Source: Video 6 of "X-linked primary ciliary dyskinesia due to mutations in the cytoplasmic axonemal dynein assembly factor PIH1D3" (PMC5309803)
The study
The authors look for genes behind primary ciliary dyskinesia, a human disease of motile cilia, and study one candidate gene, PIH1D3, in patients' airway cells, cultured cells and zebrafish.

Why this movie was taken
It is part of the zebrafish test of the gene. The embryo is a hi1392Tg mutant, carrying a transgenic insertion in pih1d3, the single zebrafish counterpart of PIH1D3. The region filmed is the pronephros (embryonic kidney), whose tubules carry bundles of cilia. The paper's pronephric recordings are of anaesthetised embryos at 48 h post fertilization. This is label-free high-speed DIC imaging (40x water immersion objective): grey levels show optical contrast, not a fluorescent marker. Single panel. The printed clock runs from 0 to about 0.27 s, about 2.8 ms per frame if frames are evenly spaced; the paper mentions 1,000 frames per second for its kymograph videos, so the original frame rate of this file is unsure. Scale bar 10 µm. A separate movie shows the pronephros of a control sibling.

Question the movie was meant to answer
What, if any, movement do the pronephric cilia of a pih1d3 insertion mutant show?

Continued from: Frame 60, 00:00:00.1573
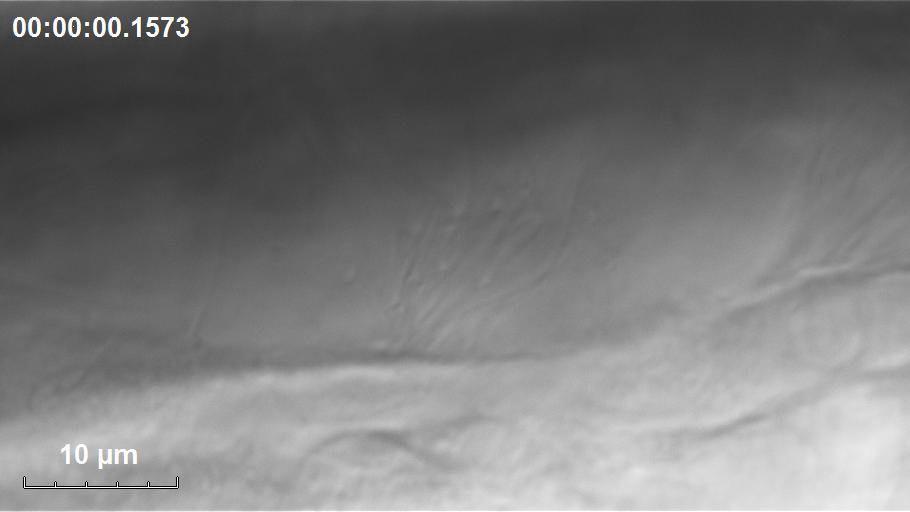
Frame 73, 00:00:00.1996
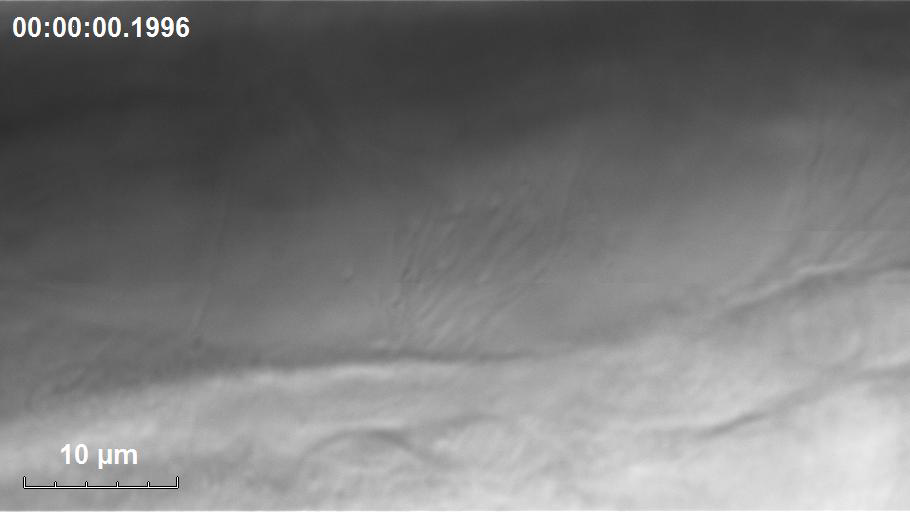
The third slow bend reaches the apical border beside the isolated fine cilium in the first milliseconds of this interval and is lost. The tufts make no stroke: the central tuft keeps its slant, bead-like points and attachments, and the second tuft its main fan, while the epithelium drifts back from its earlier sway. Part of this stretch repeats earlier images, complete or in horizontal bands, so its 42 ms give less new evidence than the clock suggests and cannot time the next bend.

Energy failure could also leave cilia motionless. The epithelium argues against this: its apical border stays smooth and the cells show no blebbing or detachment, and the repeated bending seen before 0.16 s shows that at least some cilia here have ATP. Intact cells with mostly inert cilia better fit a fault in the motor machinery, probably dynein arms not properly assembled without pih1d3.

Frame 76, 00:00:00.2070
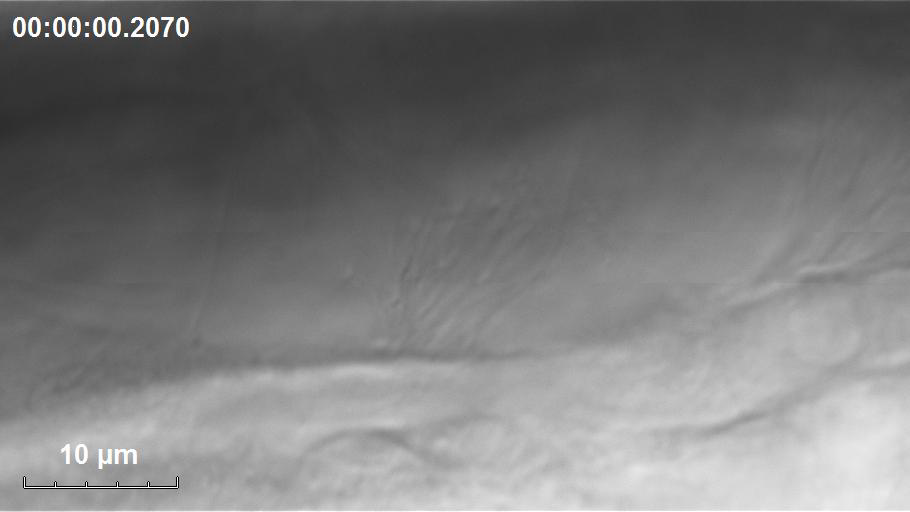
The tufts make no stroke in these 7 ms: the central tuft keeps its slant and apical attachments, and the longer shafts of the second tuft keep their angles. No new bend can be followed beside the isolated fine cilium, but bands of the image come from different moments here, so neither its absence nor small changes in single shafts tell us about motility.

The rates depend on the printed clock. The control sibling's clock runs in the same 2.5 ms steps and gives 65-69 Hz for its tufts. A true rate of 1,000 frames per second would raise that to about 165 Hz, which is implausibly fast, so the printed clock is probably right. In either case the control completes about four cycles for each bend of the slow mutant filament, and the mutant tufts complete none. Normal beating is therefore lost here whichever clock is used.

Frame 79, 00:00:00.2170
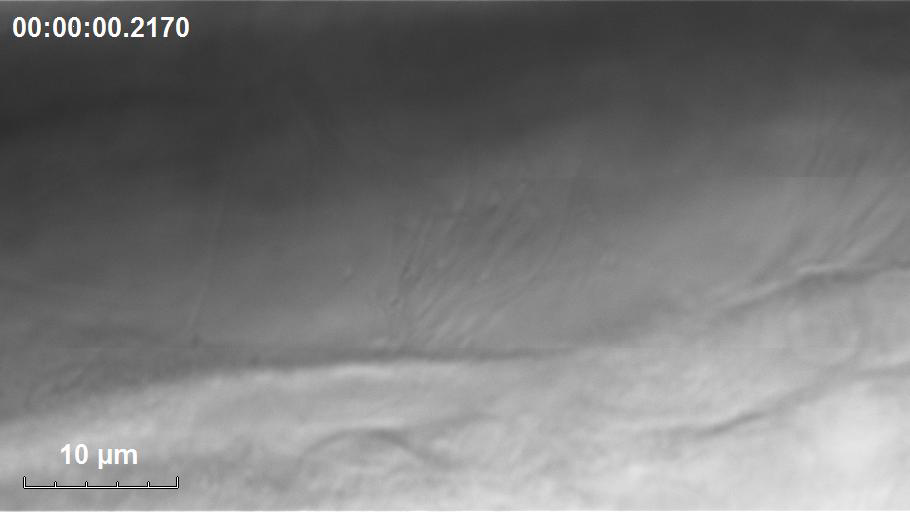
The tufts again make no stroke in these 10 ms. The central tuft holds its slant, bead-like points and attachments, and the second tuft's longer shafts rise from the same apical stretch. Beside the isolated fine cilium a compact point shows again close to the apical border, at the end of the path taken by the earlier slow bends. The image is still patched together from different moments, as straight contrast steps across lumen and epithelium show, so the point confirms that the bend recurs but cannot time it.

In other zebrafish mutants of the PIH1D3 counterpart, twister, the pronephric ducts are abnormally expanded by four days (PMC6008050). Tufts without a stroke, helped only by a few slow cilia, could likewise let fluid back up here and widen the lumen, but this short view shows neither flow nor a swelling in progress.

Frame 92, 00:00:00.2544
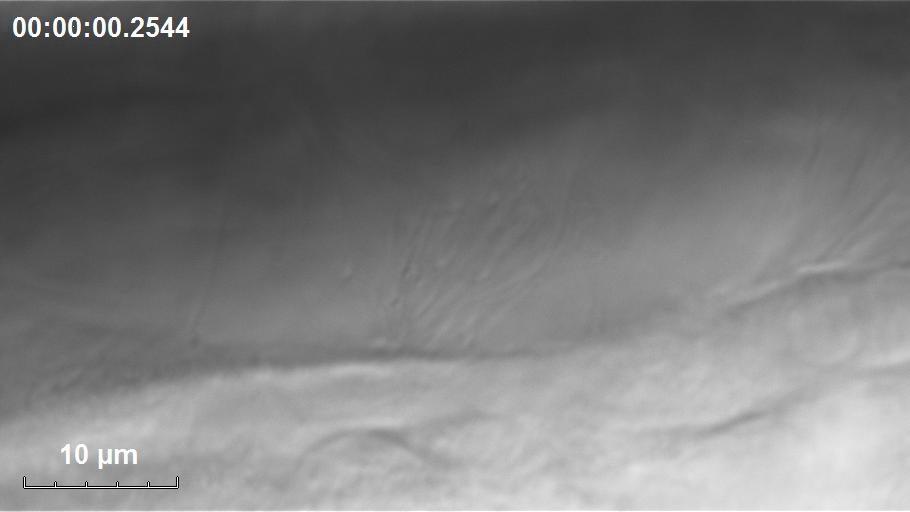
A slow bend passes beside the isolated fine cilium once more: its compact point moves about 3.6 µm in 15 ms toward the apical border. The glimpse near 0.217 s was the same image content shown early, so it was not an extra beat. This pass follows the third by about 74 ms, longer than the earlier gaps of 55 and 60 ms, so the rhythm is either irregular or blurred by the recording fault. In the second tuft a slender filament again tilts among fixed shafts, and the arch between the tufts reappears.

The central tuft keeps its slant, curved outer shaft and apical attachments, and the small speck beside it stays with the epithelium, as a tethered particle or cilium tip would. Most axonemes thus remain built but inert, and a minority bend slowly. Uneven dynein loss between cilia is the probable reason, since the movie cannot show the motors.

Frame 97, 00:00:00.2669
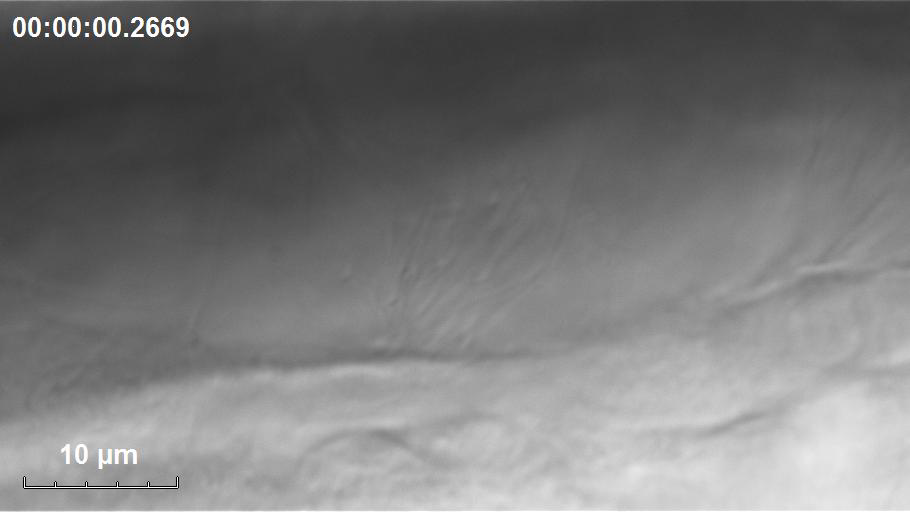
Another slow bend starts beside the isolated fine cilium: the compact point reappears where the earlier passes began and moves toward the fine cilium's base. A short filament higher in the lumen also lies across the fine cilium again, as it did near the start. The cilia that can move therefore keep returning to the same positions, as anchored, weakly beating cilia would.

The tufts make no stroke. The central tuft keeps its slant and apical attachments and the second tuft its main fan. So these cells can build and anchor cilia, but most of those in view do not beat, and the few moving ones do so far below the control sibling's 65-69 Hz. The likely reason is that too few dynein arms are preassembled in the cytoplasm. Showing this would need electron microscopy or dynein staining, and tying it to the insertion needs more siblings and ideally rescue.

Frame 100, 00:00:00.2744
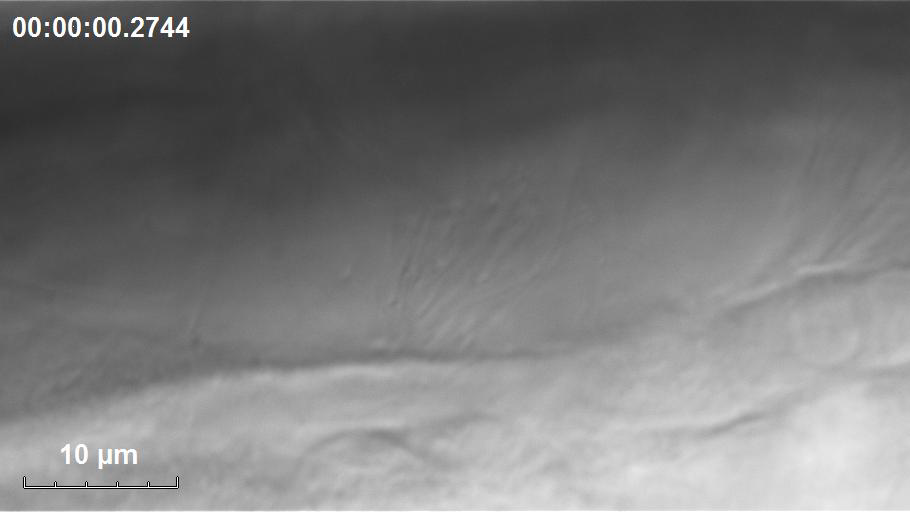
The slow bend advances through these last 7.5 ms, its compact point moving at about 0.3 mm/s along the same line and coming some 51 ms after the previous pass. Five such passes in 0.27 s average about 17 Hz, against 65-69 Hz for the control sibling's tufts. The tufts still make no stroke: the central tuft keeps its slant and apical attachments, and the second tuft's longer shafts hold their angles.

The mutant cells therefore keep cilia anchored to an intact-looking apical border, most of them motionless and a few bending slowly. Axonemes short of working dynein arms, probably through failed assembly without normal pih1d3, remain the best explanation. A little remaining Pih1d3, or inner arms that do not need it, might account for the slow movers, but so might cilia on neighbouring cells outside the focal plane. Rare strokes in the tufts, and motile cilia elsewhere in the tubule, remain possible.

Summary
In the zebrafish pronephros, multiciliated and single-ciliated epithelial cells normally beat their cilia to help move filtrate toward the cloaca. Axonemal dyneins, preassembled in the cytoplasm, slide the microtubule doublets to bend each cilium. At 0 s this pih1d3 mutant epithelium already carries two tufts of separate shafts, many about 10-12 µm long, and a fine line that is probably a single cilium. The main shafts of both tufts keep their posture through 0.2744 s, apart from a slow sway of the whole tissue by about 0.3 µm that is probably heartbeat or vibration. A few fainter filaments do move. Beside the fine cilium a bend runs about 7 µm toward the epithelium at about 0.3 mm/s, in five passes that cross the same place near 0.035, 0.090, 0.150, 0.224 and 0.274 s. Between the tufts a filament arches repeatedly, and a slender member of the second tuft tilts. The cells therefore built and anchored cilia, most of them motionless and a few bending slowly. Failed dynein-arm assembly is the probable cause, inferred from other work and not seen here.

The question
Most visible pronephric cilia show no beating, while a few faint ones bend at roughly 17 Hz. Tufts in the control sibling, on the same clock, beat at 65-69 Hz, a rhythm absent from the mutant tufts. The comparison of 0, 0.0524, 0.1073 and 0.2744 s shows the stillness best, and the frames of 0.0798-0.0998 s show a slow pass. The movie answers clearly that normal beating is lost in these tufts. It does not show that every cilium is paralysed, and the moving filaments are so faint that their bases cannot be found. Some images between about 0.16 and 0.24 s are repeated or mixed in bands, so timing there is unsure. If the camera ran at 1,000 frames per second, all rates would rise by about 2.5 times, which would make the control implausibly fast. Attributing the defect to pih1d3 needs more siblings and rescue.

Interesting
First, slow movers lie beside rigid tufts. Zebrafish twister mutants, which lack the PIH1D3 counterpart, had only immotile cilia in Kupffer's vesicle (PMC6008050). The insertion might leave some protein, the pronephros might rely on other inner arms, or one active bundle out of focus might stir its neighbours. The movement is clear and its cause is not. Dynein staining of single cilia with measurement of remaining transcript could separate these.

Second, the shafts splay 10-12 µm into a seemingly roomy lumen, while each beating tuft in the control sibling stays within a column 3-4 µm wide. Fluid retention could widen the tubule, as pronephric ducts expand in twister mutants by four days (PMC6008050), or idle cilia could lose the cohesion of a beating bundle. Confidence is moderate for the difference and low for the cause; lumen diameter and dextran clearance could be followed in siblings and mutants.

Third, both tufts and the fine cilium lean broadly the same way. The epithelium may orient basal bodies without normal beating, or residual filtrate flow may hold the shafts over. The lean is fairly clear, its cause is not. Basal-foot orientation by electron microscopy and tracer beads, with filtration blocked, could separate these.

